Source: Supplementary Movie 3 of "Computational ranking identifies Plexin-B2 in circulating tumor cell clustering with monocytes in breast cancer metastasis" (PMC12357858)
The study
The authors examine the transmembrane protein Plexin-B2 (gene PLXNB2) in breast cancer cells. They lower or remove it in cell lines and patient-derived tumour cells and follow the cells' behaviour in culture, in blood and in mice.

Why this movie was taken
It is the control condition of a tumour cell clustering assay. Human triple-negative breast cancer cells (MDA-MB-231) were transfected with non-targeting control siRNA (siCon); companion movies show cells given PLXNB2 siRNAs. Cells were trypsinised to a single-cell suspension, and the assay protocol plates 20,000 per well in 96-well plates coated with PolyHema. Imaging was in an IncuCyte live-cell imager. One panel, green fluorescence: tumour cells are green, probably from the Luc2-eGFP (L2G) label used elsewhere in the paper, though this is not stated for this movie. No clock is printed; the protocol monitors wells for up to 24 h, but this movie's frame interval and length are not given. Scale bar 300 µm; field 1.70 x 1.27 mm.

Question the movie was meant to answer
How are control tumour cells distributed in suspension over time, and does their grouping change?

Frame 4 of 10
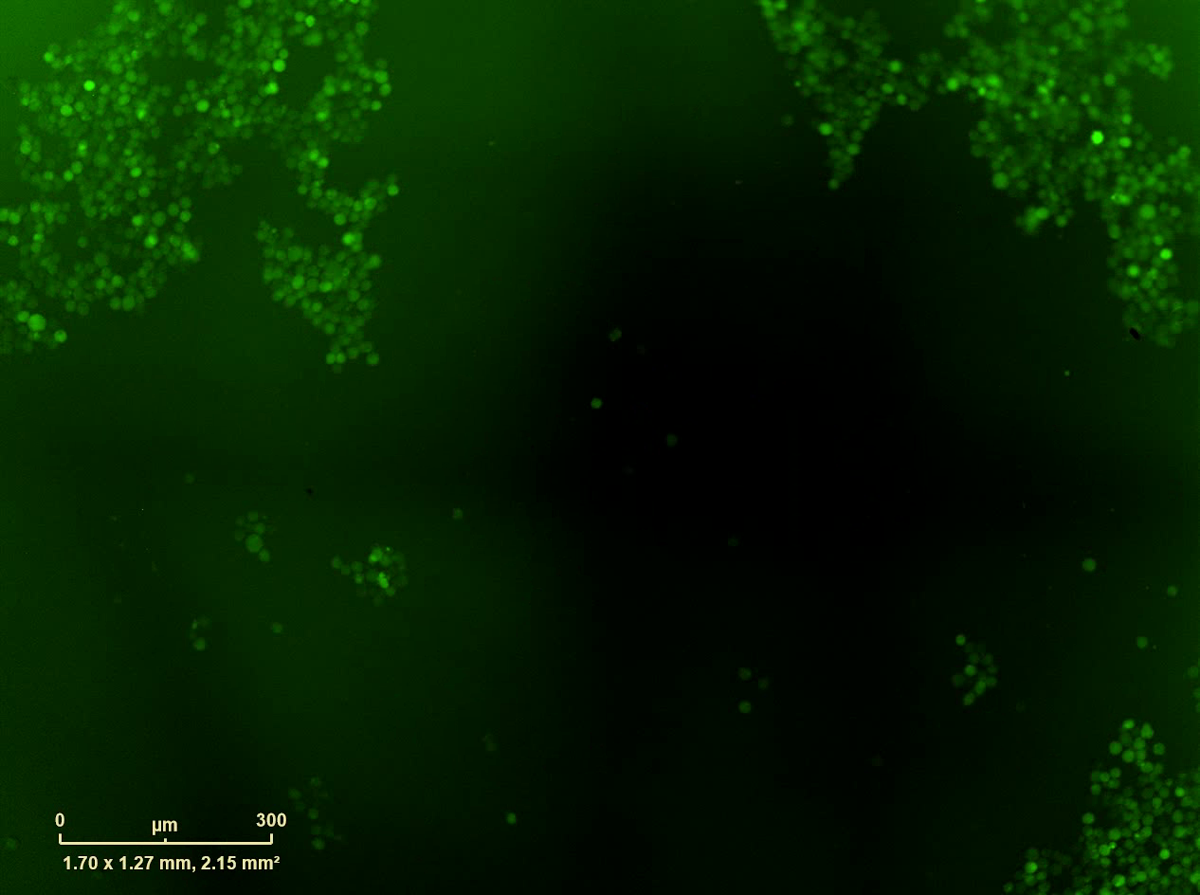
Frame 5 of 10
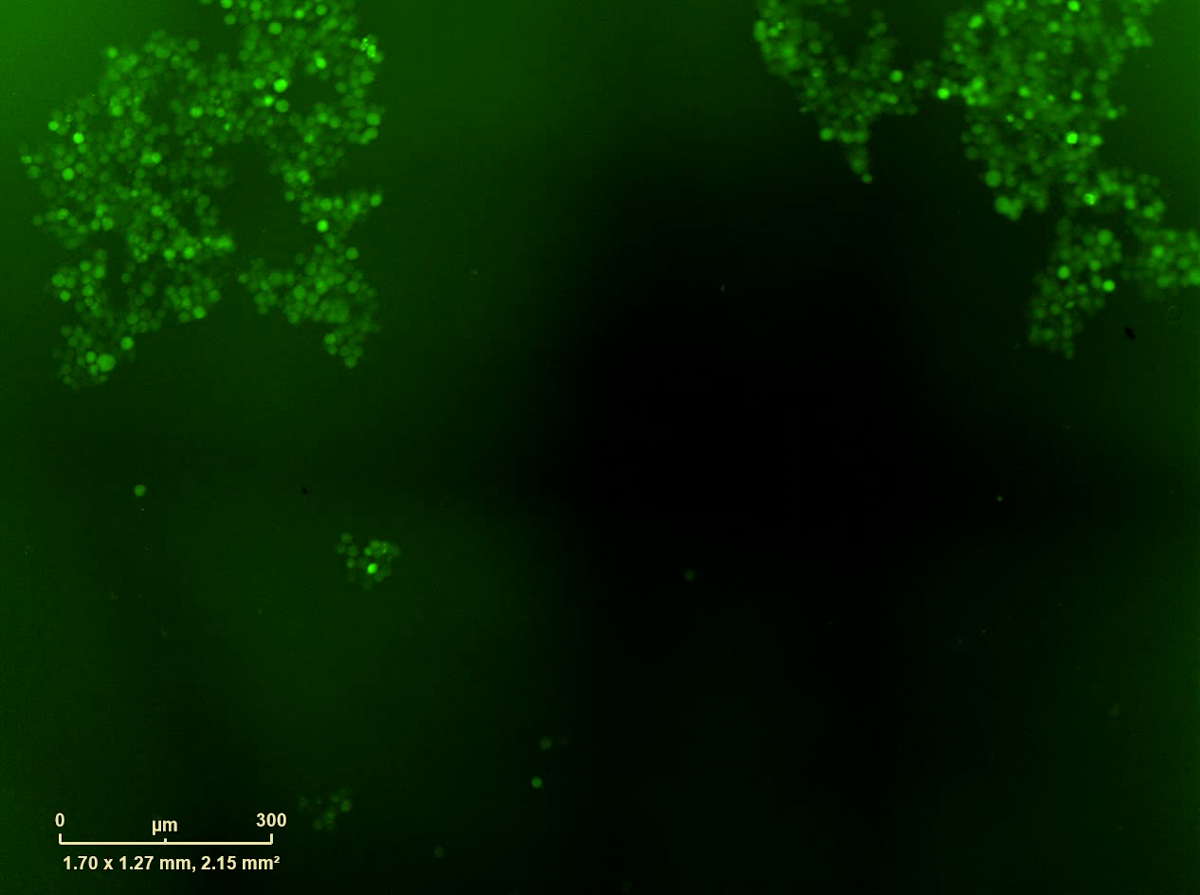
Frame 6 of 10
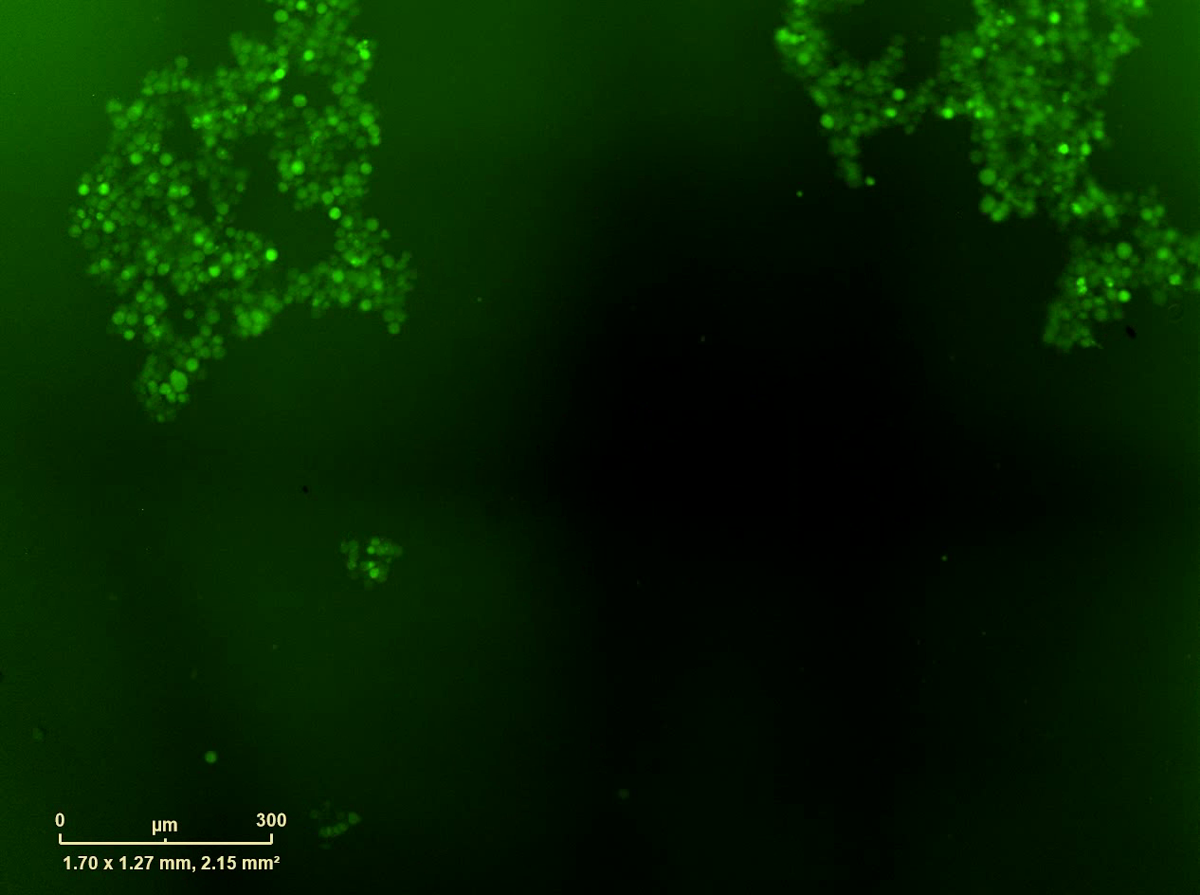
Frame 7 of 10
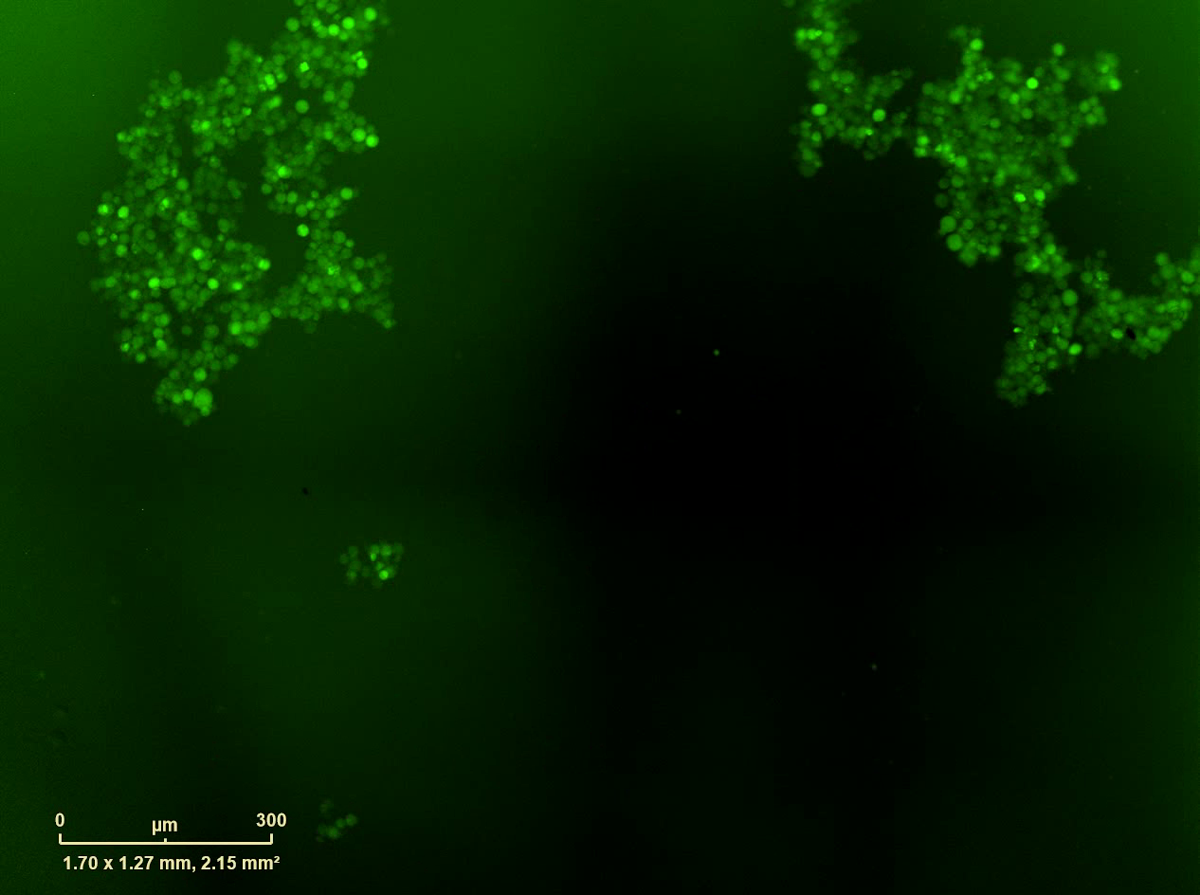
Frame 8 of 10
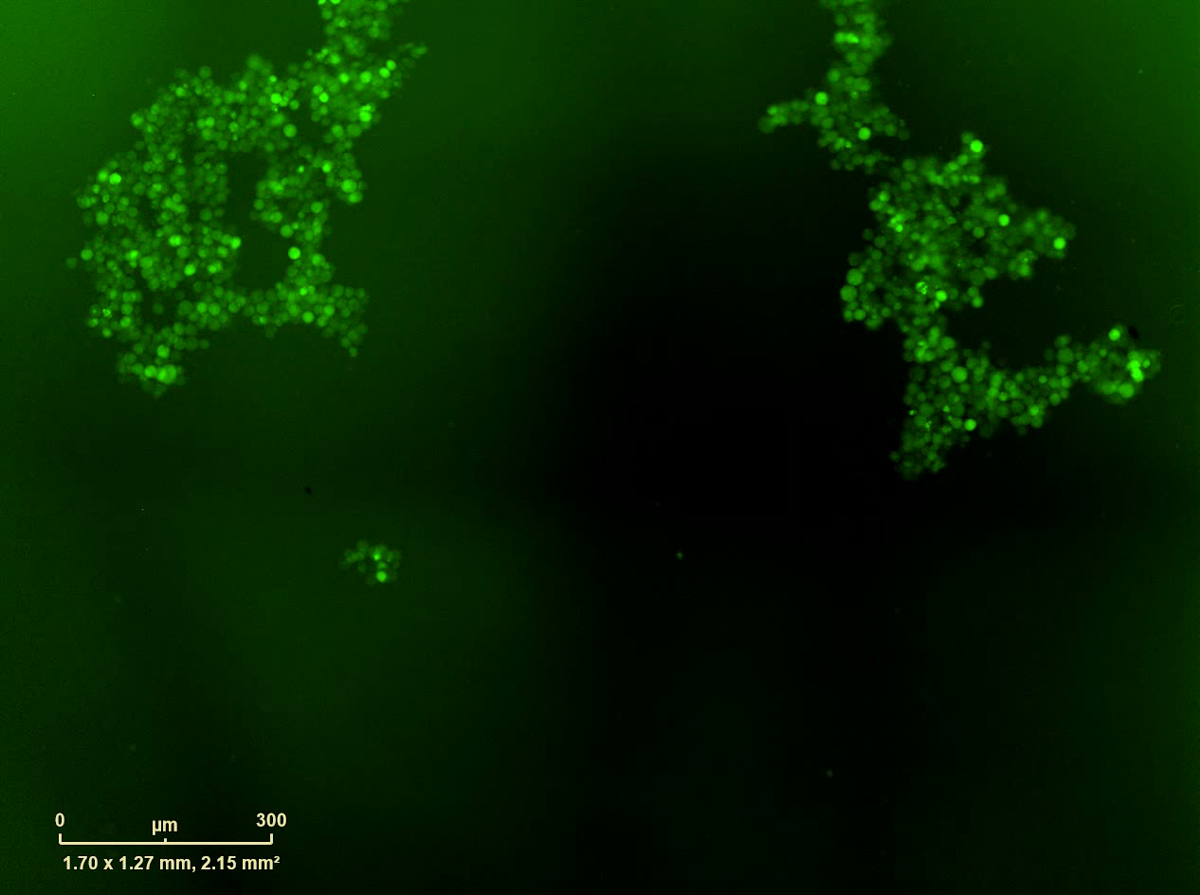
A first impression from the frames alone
Aggregates shrink without rounding up, like a contracting gel rather than a liquid drop. Seen: the left sheet loses about 40% of its footprint from frame 4 to frame 9, yet it keeps a lower tip, gains a visible upper arm and retains a hole remnant. The right raft keeps its arms and deep bay while recognisable cells keep their neighbours. Established: tissues with liquid-like surface tension normally smooth clefts and round up. Inference: contacts may form faster than cells can exchange neighbours, so the network contracts while its shape is locked in (arrested coalescence). Irregular, porous clusters would expose more cells and carry more weak necks than compact spheroids. Uneven flow could also compress the sheets, and the movie may end before rounding.

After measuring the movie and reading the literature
Loose cancer cell sheets tighten before rounding
Floating sheets of breast cancer cells draw together and close their holes while staying ragged over the few frames filmed, and one small clump in a companion movie becomes partly rounded, so ordinary compaction caught partway is the simplest reading and a locked-in shape is not shown.

Tumour cells that settle on a surface they cannot grip first touch, then tighten. The first reader proposed that here the tightening is that of a contracting gel with its shape locked in. The tests that would decide this, a timed z-stack, longer imaging, and fixed or myosin-inhibited cells, do not exist for this movie, so the mechanism stays untested.

The contraction is seen in both large aggregates. In the left sheet, tracked cell patches give areal factors of 0.84, 0.87 and 0.90 over frames 5 to 8. The tracker returns 1.00 without contraction and recovers an imposed one; unrelated images give about one fifth spurious matches, making frame 4 to 5 weak. The outline changes less than claimed: convex extent falls 26-28% and covered area at most 12%. Nearest-neighbour spacing of detected cells did not fall. The frame crops the sheet, frame 9 is out of focus and frame 10 repeats it.

The absence of rounding is partly right. Arms, tip and bay persist, solidity levels off after frame 6 and elongation grows. Yet after blur matching the left perimeter halves and its gaps shrink. The hole began as an open bay that cells bridged.

Of five companion movies, two show contraction in both outline and tracking; in one control the outline grew while tracking contracted, in one tracking was too weak, and in one there was no tracked strain. In the knockdown movie a single small clump became more compact, solidity 0.60 to 0.90, though still oblong and with less covered area (correcting a cropped value). That one clump suggests, but does not establish, that size sets how fast shape relaxes. A small cluster in the main movie stayed nearly still while tightening slightly, so flow is unnecessary there; for the big sheets flow is not excluded.

The figures of this assay that I opened measure cluster area and number, not shape. Area flattening after 4 h may partly reflect compaction, an untested inference. The nearest paper describes loose fibroblast aggregates compacting and rounding over 48 h on non-adhesive surfaces; MDA-MB-231 aggregates are compact by day 3 and shrink further by day 7.

Verdict: a real but ordinary compaction stage, more likely than a locked gel, which these five informative intervals cannot exclude. Comparing rounding time with raft size in a timed z-stack would settle it.

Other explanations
1. Arrested coalescence / contracting gel (first reader): about 20%. For: contraction at short and long range, retained arms and bay, solidity plateau, high retention in accepted pairs. Against: edges and gaps relax; one small clump becomes more compact in outline. Five informative intervals cannot separate arrest from slow relaxation; larger viscous drops also relax more slowly (established).
2. Passive gathering by convection, meniscus or an uneven coated floor: about 15% as main cause in frames 5-9, more plausible for the sweeps in frames 1-4 (inference). Against: the near-stationary small cluster, but that is one cluster of about 8-9 detected cells which moved about 17 um between frames 4 and 5. No flow tracer, so not excluded for the large sheets.
3. Crop, defocus or threshold artefact: does not produce the tracked strain (controls) but explains part of the apparent footprint change and the look of frame 9.
4. Thickening in z: compatible with either reading, untested. Left-sheet summed green rises 2.64 to 3.36 x10^6 (frames 5-9), which brighter GFP or incoming cells would also give.

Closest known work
Nearest: PMC7787963 (opened). Fibroblasts on agar or poly-HEMA aggregate within 6 h and are round by 48 h; loose assembly then compaction is described as the known sequence. Same process and coating; different cells, no strain map. Left as new here: only a cell-tracked strain estimate for MDA-MB-231 rafts.
PMC9394479 (opened): MDA-MB-231 aggregates in low-attachment plates are compact, well-bordered and shrink further between days 3 and 7. Same line; days, not hours.
PMC8358442 (opened): ovarian cancer cells form dysmorphic clusters in suspension that later become smooth; other tumour.
PMC7387529 (opened): spheroid fusion departs from the liquid-drop model; preformed spheroids.
PMC13768457 (opened in part): MDA-MB-231 peripheral aggregates compact before invasion, with matrix.
PMC13116449 (search opening only): lists MDA-MB-231 spheroids as loosely adhered, which speaks for persistent looseness and conflicts with PMC9394479.
PMC8517024 (search opening only): Plexin-B2 alters actomyosin contractility and adhesion in stem cells.
Specific searches for arrested coalescence of aggregates returned no matching paper in this open collection.

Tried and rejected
Correction: the Movie 4 top-clump value for frame 9 in a check (circularity 0.76, solidity 0.94) was an artefact, because the analysis window cut the clump. Remeasured in two larger windows: 0.66 and 0.90. 
Thresholding with whole-field backgrounds merged sheets with uneven background. The first segmentation script failed after the sharpness measure; output of a check was truncated and the missing companions rerun in a check. Rejected tracking: right raft 7->8 (0.54, 32/149), Movie 15 6->7 (0.64, 11/95) and 4->5 (0.76, 58/120, while cells join), Movie 9 8->9 (0.73, 42/237). Mask-based area of the small cluster was not monotonic, so weighted moments were used. Movie 5 (siPB2-10) was not opened because the five-movie limit was used.

